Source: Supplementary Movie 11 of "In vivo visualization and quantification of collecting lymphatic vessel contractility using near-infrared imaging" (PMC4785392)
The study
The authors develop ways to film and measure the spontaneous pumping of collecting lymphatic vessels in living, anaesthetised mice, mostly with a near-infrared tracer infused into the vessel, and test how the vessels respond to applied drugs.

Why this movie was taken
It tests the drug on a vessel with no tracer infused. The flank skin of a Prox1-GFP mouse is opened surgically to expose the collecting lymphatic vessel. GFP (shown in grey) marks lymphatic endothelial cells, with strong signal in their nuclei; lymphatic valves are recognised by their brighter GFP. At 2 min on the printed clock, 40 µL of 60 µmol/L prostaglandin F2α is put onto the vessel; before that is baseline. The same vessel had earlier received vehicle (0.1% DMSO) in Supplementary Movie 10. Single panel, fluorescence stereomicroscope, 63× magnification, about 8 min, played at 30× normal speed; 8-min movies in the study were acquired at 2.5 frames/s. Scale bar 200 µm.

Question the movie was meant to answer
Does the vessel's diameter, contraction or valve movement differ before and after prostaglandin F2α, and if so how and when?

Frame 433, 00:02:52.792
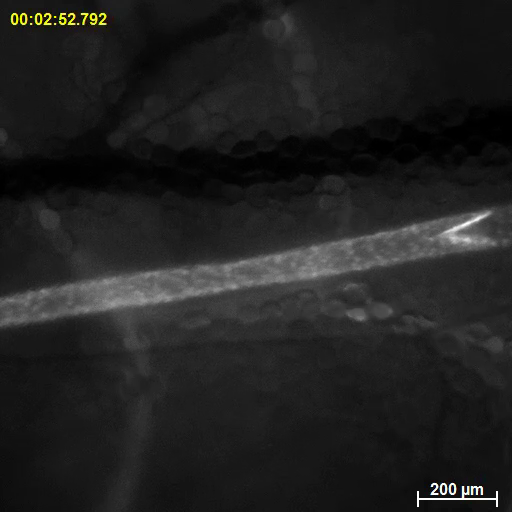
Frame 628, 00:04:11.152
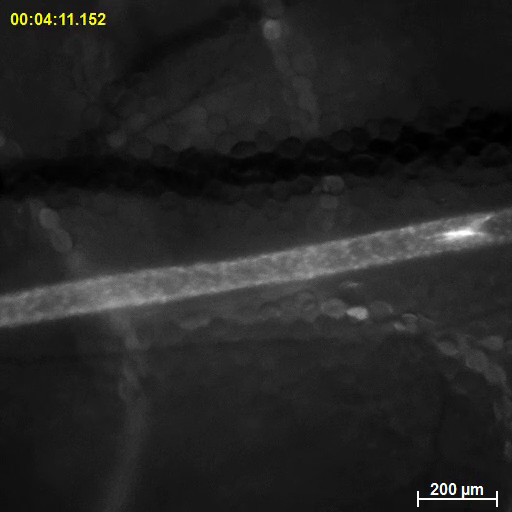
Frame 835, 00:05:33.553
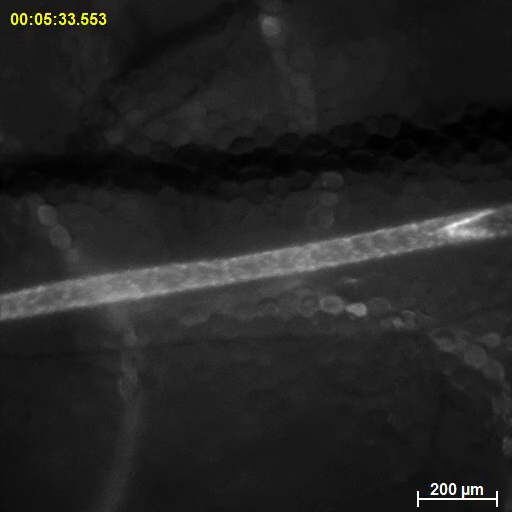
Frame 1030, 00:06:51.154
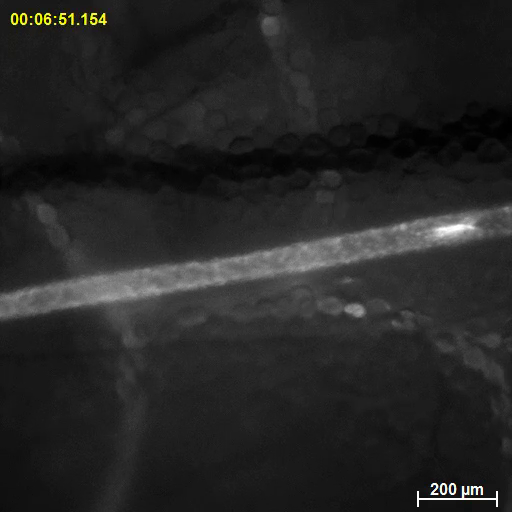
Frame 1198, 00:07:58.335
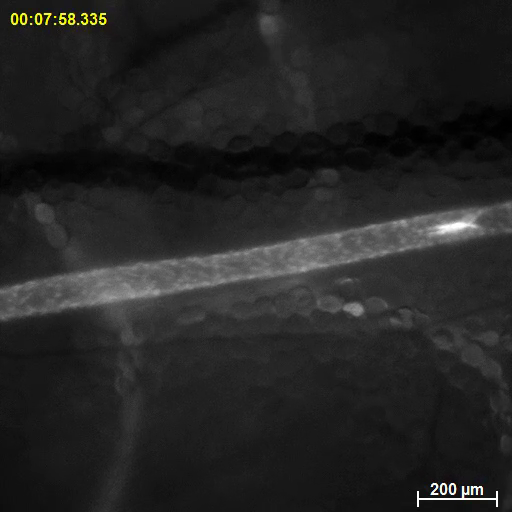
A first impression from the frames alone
The valve cycles at its own period, about 12 s, while the adjoining wall beats about every 9 s. Seen: the kymograph through the valve shows V episodes about 12-13 s apart from about 3:28, while the long segment beats about every 9 s. The short upstream stretch moves at about the valve's rhythm. Established: neighbouring lymphangions can be electrically coupled or can pump separately. Inference: two pacemakers meet at this valve, and it reports the pressure difference between them. The ratio is close to 4:3, so weak mode-locking is possible, but this is a guess.

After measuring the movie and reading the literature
Lymph valve flips slower than its neighbouring wall beats
In one mouse lymph vessel given a contraction-stimulating drug, a valve flipped open and shut 21 times while the long stretch of vessel beside it beat 32 times, and the flips went with the short visible stretch on the valve's other side instead.

A lymph valve normally works once per beat of its neighbours. In this one vessel it did not. What cannot be tested comes first: pressure, muscle calcium and all but about 55 um of the upstream wall are missing, so the cause stays open.

After prostaglandin F2a the valve stays in its V form until about 182 s, then flips between V and a collapsed midline form. From 200 s there are 21 V onsets, median interval 12.4 s, against 32 contractions of the long segment, mean interval 8.75 s. The valve is regular near 12.4 s until 345 s and irregular afterwards, averaging 13.7 s. It remains slower than the long segment in both halves.

The valve goes with the short upstream stub. Of 20 valve cycles, 16 hold exactly one stub trough and 12 exactly one long-segment trough; the diameter difference across the valve rises at 20 of 21 onsets. Onsets cluster in the stub cycle (R=0.68) far more than in the downstream cycle (R=0.22), although one of three tests of the latter gives p=0.037. The rhythm changes abruptly along the wall at the valve, and other edge-finding methods agree. A slow stub rhythm was present at 126-180 s, before the valve cycled, but over only 3-4 peaks.

Several results cut the other way. The stub also carries the 9 s rhythm. Its 12 s coherence with the valve, 0.78, barely passes a shifted null of 0.75. The stub widens as the V forms, so it may be filled from out of frame. In Movie 3, the only other movie where both sides and a cycling valve can be read, everything runs 1:1 near 10 s; there the diameter difference predicts valve state with the same sign, but the left side alone does better and the right side alone has the opposite sign. In Movie 10, same vessel with vehicle, the valve never cycles.

So unequal rhythms on the two sides, with the valve following their balance, is the best reading. Two pacemakers is an inference at about 0.4. The proposed 4:3 locking is not supported: the ratio drifts from 1.31 to 1.67. An effect of the drug on coupling is untested.

The paper reports only activation of valve function, and Figs 1-5 and the full supplement hold no valve time course. Incomplete entrainment between lymphangions is known, nearest in PMC7600536 and as cited in PMC12148206 and PMC10692214. What remains new is modest: one valve, live, timed at a non-1:1 ratio to one neighbour.

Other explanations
1) Passive filling of the stub by a contraction out of frame or from a side branch: fits widening at onset; not excluded; 0.3.
2) One 9 s pacemaker with beats skipped at the valve, or the valve shaping the stub rhythm: for, 9 s rhythm in the stub and circular-shift p=0.037 against the downstream phase; against, slow stub motion before cycling and poor downstream count match; 0.15-0.2.
3) Weak 4:3 locking: openings show third-harmonic clustering (R3=0.60, no circular shift reached it), closings do not (p=0.15), neighbouring shifts are correlated, and the ratio moves from 1.31 to 1.67; 0.1.
4) Breathing, focus or stage motion: focus not coherent; x shift coherent, about 1 um, 12 s power 0-0.003 at baseline against 0.01-0.07 later; probably the vessel tugging tissue; 0.05.
5) Leaflet brightness biasing the edges: other edge methods agree; 0.03.

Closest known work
Nearest opened: PMC7600536 (passages). Mouse popliteal vessels: contractions normally entrain across lymphangions; without muscle connexin45 several pacemakers fail to entrain the segment; raised downstream pressure recruits new sites. Same: rhythm can be set locally along a valved vessel. Differs: mutant or pressure-loaded isolated vessels, no leaflet timing in the passages read.
PMC12148206 (passages): a variable degree of entrainment between adjacent lymphangions, from earlier work; pressure dominates pacemaking site.
PMC10692214 (passages): model paper citing early data that contractions 'are not always coupled'.
PMC6456495 (abstract only): lymphangions entrain to oscillatory flow.
PMC6139274, PMC4867355: not available.
Left as new: leaflet timing measured live at a non-1:1 ratio to one neighbour, in one vessel. Searches covered open papers only.

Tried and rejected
Mode-locking: harmonics 1-6, interval shuffle and circular shifts; dropped because closings disagree and the ratio drifts. A steady 12 s valve clock: holds for 205-345 s only. Coherence as main evidence: dropped, barely above its null. V = closed: after collapse to blob the stub narrows and the long segment widens, as flow through an open valve would give; disfavoured because stub-downstream coupling is stronger in V (0.79 against 0.54) and V begins as the right side contracts in Movie 3; not excluded. Movie 2 as a second test: no usable signal. Leaflet-peak readout before 120 s flips between two equally bright leaflets and is not motion.

